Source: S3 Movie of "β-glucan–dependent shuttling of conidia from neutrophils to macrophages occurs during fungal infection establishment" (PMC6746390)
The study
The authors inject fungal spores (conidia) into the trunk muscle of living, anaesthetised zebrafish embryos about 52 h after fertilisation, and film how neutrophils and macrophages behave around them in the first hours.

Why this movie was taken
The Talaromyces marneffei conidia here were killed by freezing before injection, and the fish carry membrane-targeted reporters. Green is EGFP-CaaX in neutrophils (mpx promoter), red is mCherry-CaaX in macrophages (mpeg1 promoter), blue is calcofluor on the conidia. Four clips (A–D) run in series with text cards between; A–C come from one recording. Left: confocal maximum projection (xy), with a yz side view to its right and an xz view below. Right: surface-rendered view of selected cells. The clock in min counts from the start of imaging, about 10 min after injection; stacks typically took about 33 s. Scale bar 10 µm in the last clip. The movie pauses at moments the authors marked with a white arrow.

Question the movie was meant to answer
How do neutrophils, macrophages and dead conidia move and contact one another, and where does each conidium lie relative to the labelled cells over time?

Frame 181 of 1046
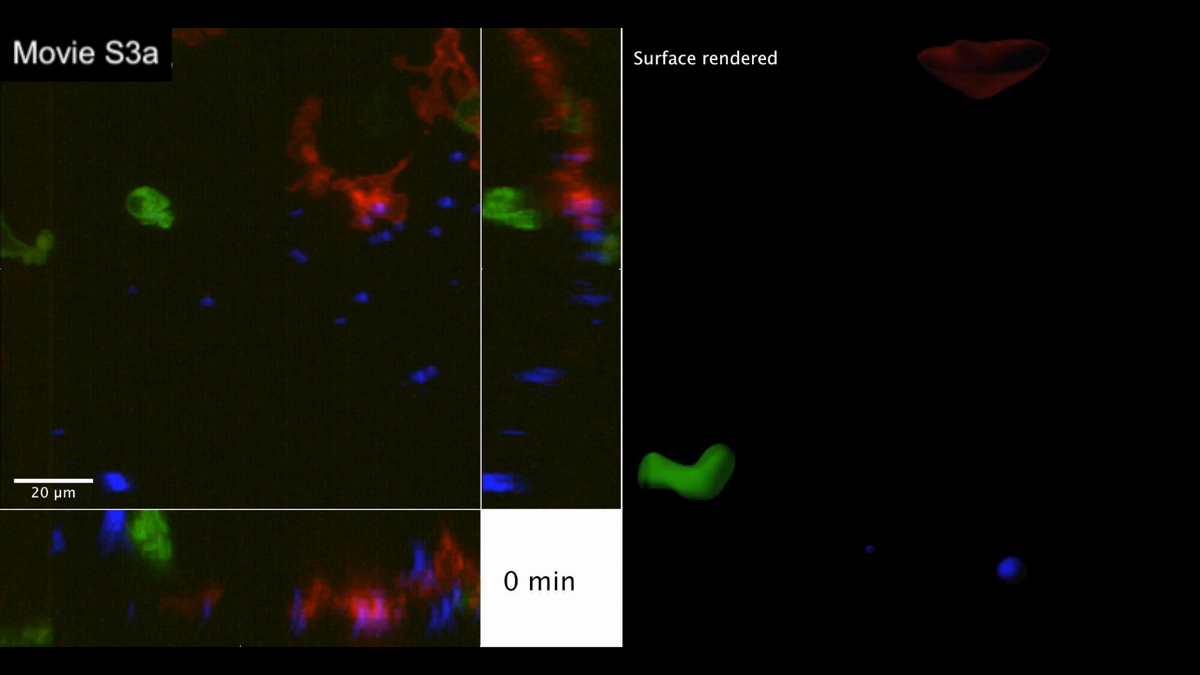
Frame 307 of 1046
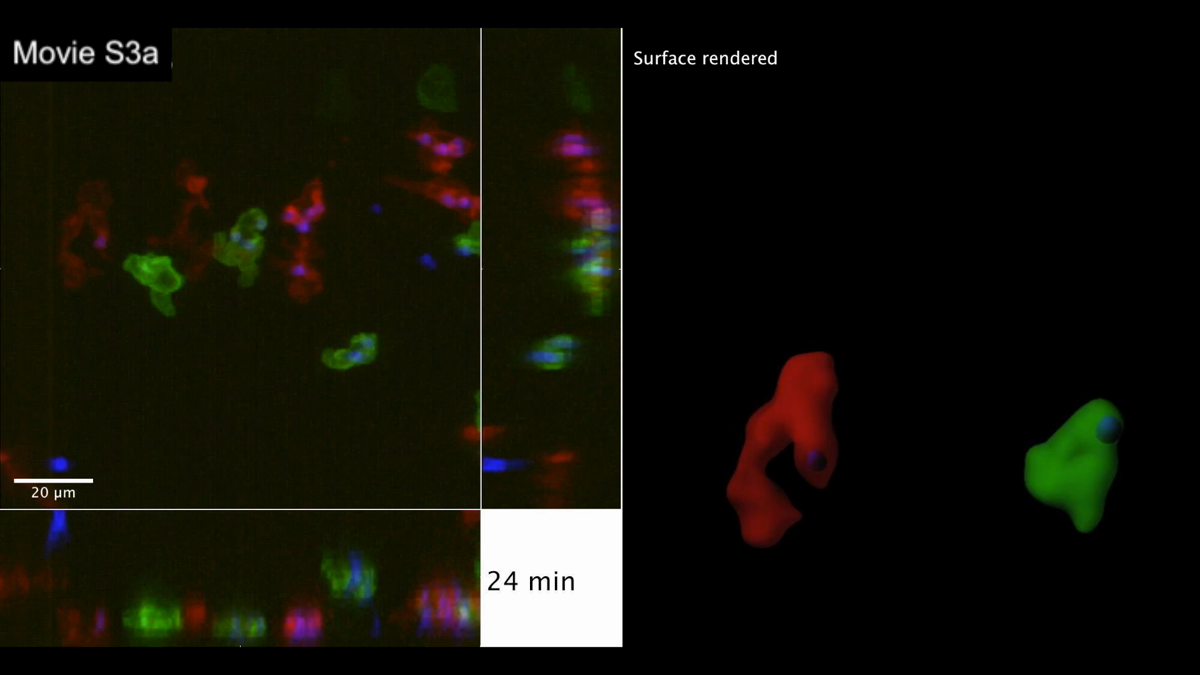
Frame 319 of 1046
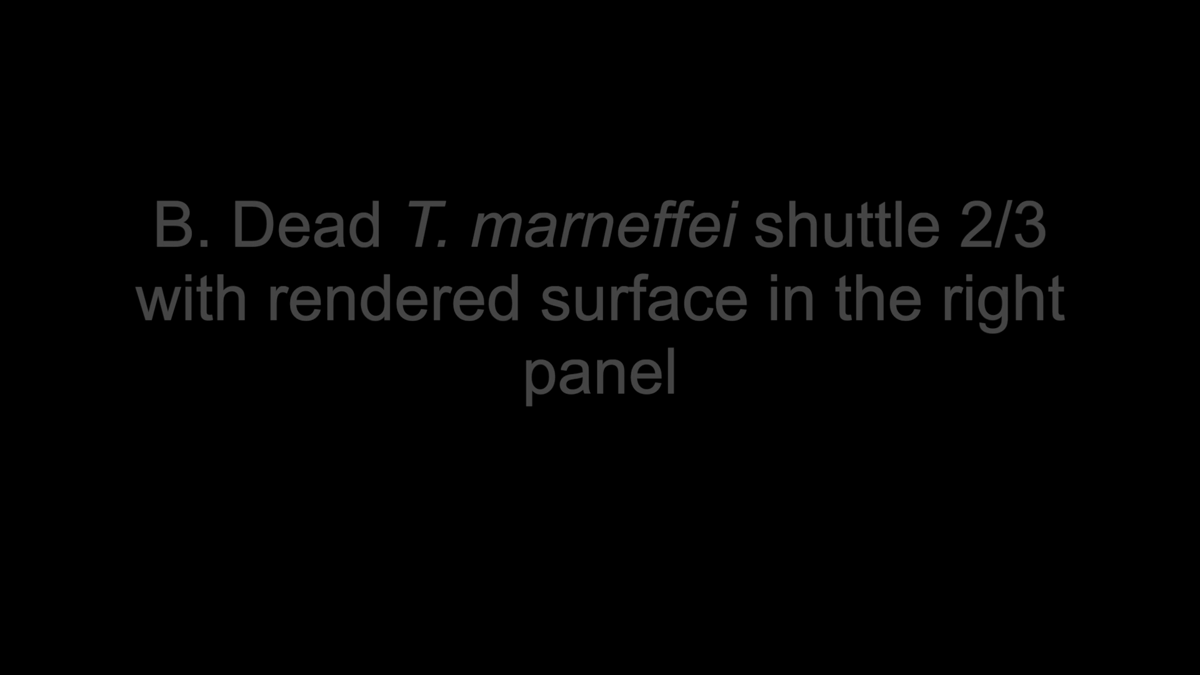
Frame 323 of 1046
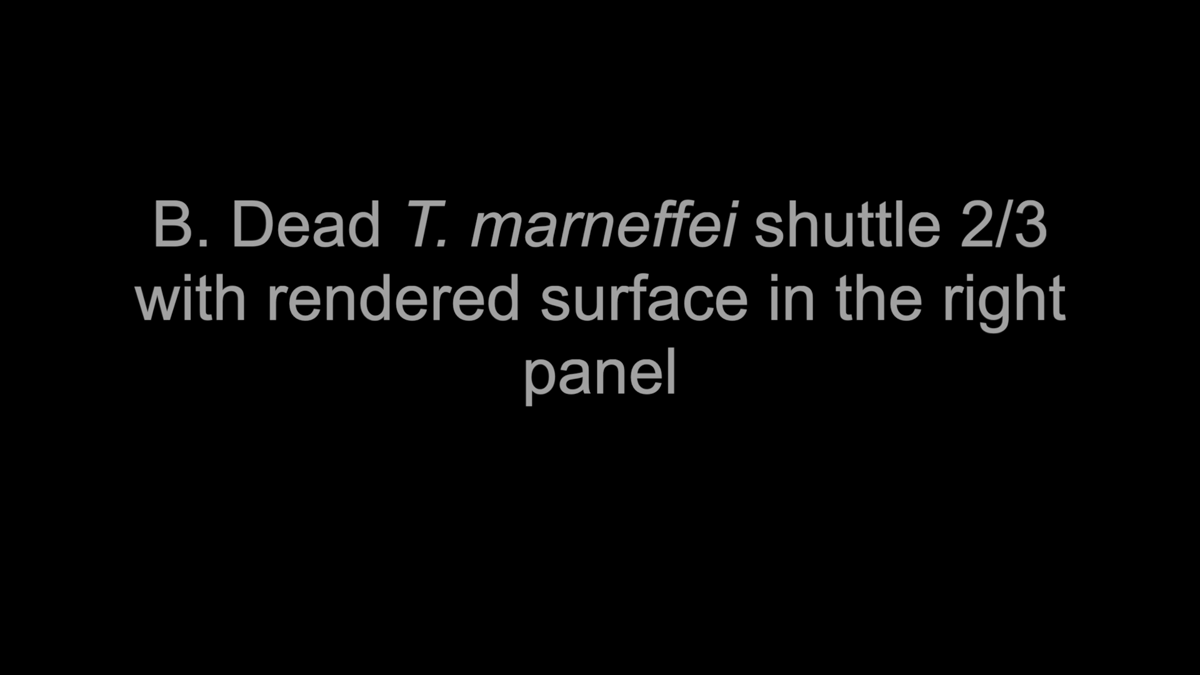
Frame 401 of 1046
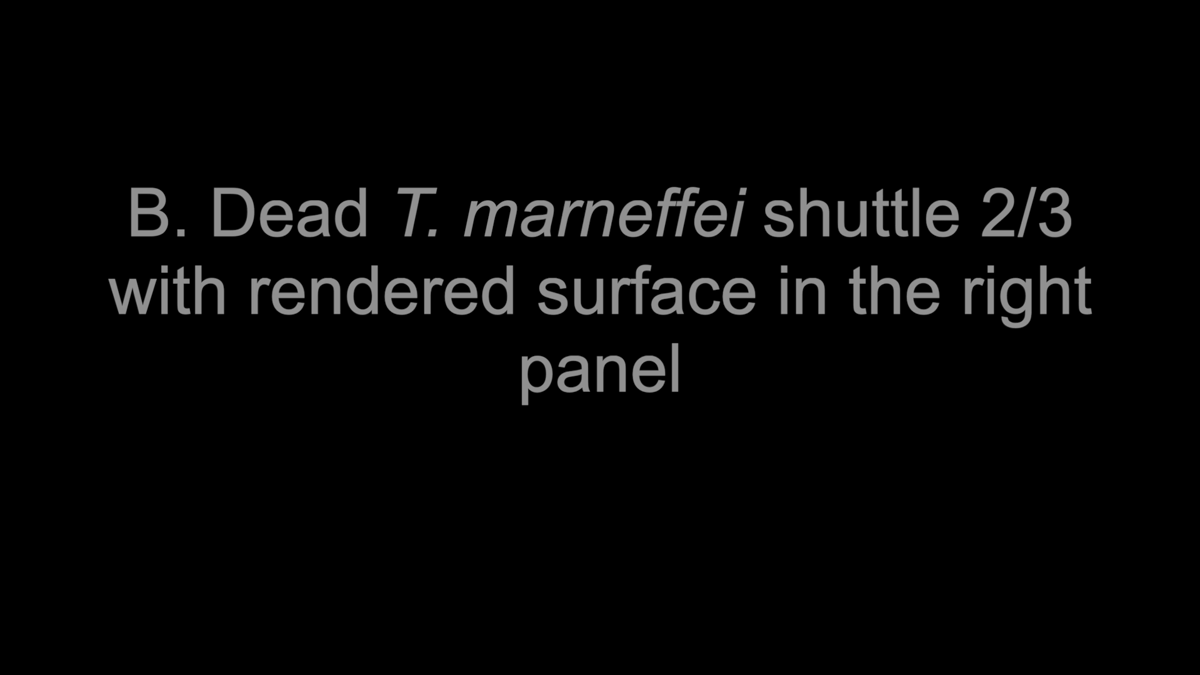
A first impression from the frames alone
Living neutrophils hand dead conidia to macrophages, always in that direction. Seen: in each clip a calcofluor-labelled spore starts within or on EGFP-CaaX membrane. It comes to lie at a contact with a macrophage and stays there when the neutrophil leaves. The donors crawl off intact: in A one still holds a spore, and in B one leaves at about 7 µm/min. Known: pathogens usually pass between phagocytes when a macrophage clears a dying host cell or when the pathogen drives its own escape. Inference: a dead spore cannot drive the move and the donors do not look dying, so host cells probably carry out the exchange, perhaps in response to a heat- or freeze-stable wall ligand. The clips were selected, so they show that it happens, not how often.

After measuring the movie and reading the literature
Living neutrophils pass dead spores to macrophages
In four of four clips chosen by the authors, a dead fungal spore carried by a crawling neutrophil ends up with a macrophage while the neutrophil crawls on, as the source paper reports, although in one clip the spore sits bare at the macrophage's edge at two timepoints before being covered.

What cannot be shown comes first. Whether passage is always from neutrophil to macrophage is untestable in four chosen clips, and why it happens is not tested in this movie at all. What is seen is that in 4 of 4 clips a dead spore moves from neutrophil-green to macrophage-red surroundings while the donor stays whole and crawling.

Clip A is clearest. The neutrophil collects a free spore between 3 and 6 min, carries it with a second, and meets a macrophage process at 18 min. One spore ends in red (R/B 0.58-0.73) with green at bleed-through level; the donor keeps the other and takes up more, which argues against clearance of a dying cell. In C and D red at the spore is weak but above 95-98% of random sites, and in C a faint red bridge reaches the macrophage. C's spore keeps green above that of in-macrophage spores (0.68 falling to 0.30, against 0.10-0.16) for 12 min after the donor leaves; D does so weakly, A and B do not.

Clip B goes against the clean account. The authors' arrow falls at 6 min, with the spore still green. At 12 and 15 min it has neither label above bleed-through in xy (R/B 0.11-0.12) or xz (0.02-0.13), and their rendering shows it bare; red covers it from 18 min as a brighter red cell arrives. The yz view shows red and green there because cells overlap that line of sight, so it does not help. Neither drift nor fading explains the gap. Macrophage-level red stays 2 um away, so deposit on the macrophage's edge followed by engulfment, and direct handover with membrane too dim to see, are about equally likely. Drop-off and pick-up is documented elsewhere in the paper.

The proposed cause is supported by the paper's other experiments: no shuttles of plain beads, 10 in 22 with beta-glucan beads, 3 in 24 after glucanase; a low-glucan mutant gave no significant drop, and Dectin-1 loss only reduced the rate. The paper names the process, reports one direction, and does not exclude the other. Fig 3 is this recording.

Other movies were viewed, not measured. Searches found no second report.

Verdict: real in outline and already the source paper's headline. The only residue is one event, clip B; the original 33-s z-stacks could settle whether any membrane encloses that spore between 9 and 18 min and which macrophage takes it.

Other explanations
1) Drop-off then separate pick-up. Real elsewhere in the paper (S5 Fig, S7 Movie). For: 1 of 4 clips (B) shows two bare timepoints in xy and xz, and brighter red arrives as the spore turns red. Against: macrophage-level red stays 2 um away; A, C and D show no bare timepoint. About 50% B, 10-15% A, C, D.
2) Death or efferocytosis of the donor: against, donors whole and motile in 4 of 4; under 3% within the clips, later death not filmed.
3) Macrophage biting off a spore-bearing neutrophil fragment (trogocytosis-like): fits green kept in C and weakly in D; inseparable from phagosome transfer here; the paper discusses it. About 30% as mechanism.
4) Projection overlap: weakened for C by the continuous faint red bridge and for D by ring red above 98% of random sites, but side views are blurred; about 10%.
5) Blue bleed-through read as membrane: excluded for C's green by reference spores; not excluded for D, where blue saturates.

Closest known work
Nearest opened: PMC6746390, the source paper; same event, same recording, so nothing of the headline is left as new. What is left is one clip's bare interval (B), a detail. PMC6010348 (opened by keyword only): same group and T. marneffei fish model; macrophages protect conidia; no live handover in the matching passages. PMC1976318 (not opened, abstract start only): Cryptococcus lateral transfer between macrophages; direct passage, but same cell type and live yeast. PMC3001901, PMC7604347 (not opened, search hits only): zebrafish neutrophil-macrophage imaging, no spore handover in the openings. Neutrophil-to-macrophage cytoplasm transfer in inflammation (the paper's ref 24) is known to me only through the source text.

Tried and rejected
Reverse passage in A: one spore added to the donor was at free level beforehand, so taken from tissue; I did not trace every spore. Drift in B: the spore stays within about 2 px (0.5 um) at 12-18 min and a second spore stays put, so no. Fading red in B: macrophage body 38-41 at 12-15 min against 34 at 9 min, so no. B bare interval in side views: xz agrees, yz is contaminated. Random-ring test in B: the spore's ring at 12-15 min exceeds only 79-84% of random sites, but the random sites include macrophages, so it decides nothing. C as a spore with no macrophage: rejected by faint red bridge. Automatic neutrophil distance in D and late C is unreliable because green at the spore passes threshold. A first xz attempt gave no output and was rerun in a check.

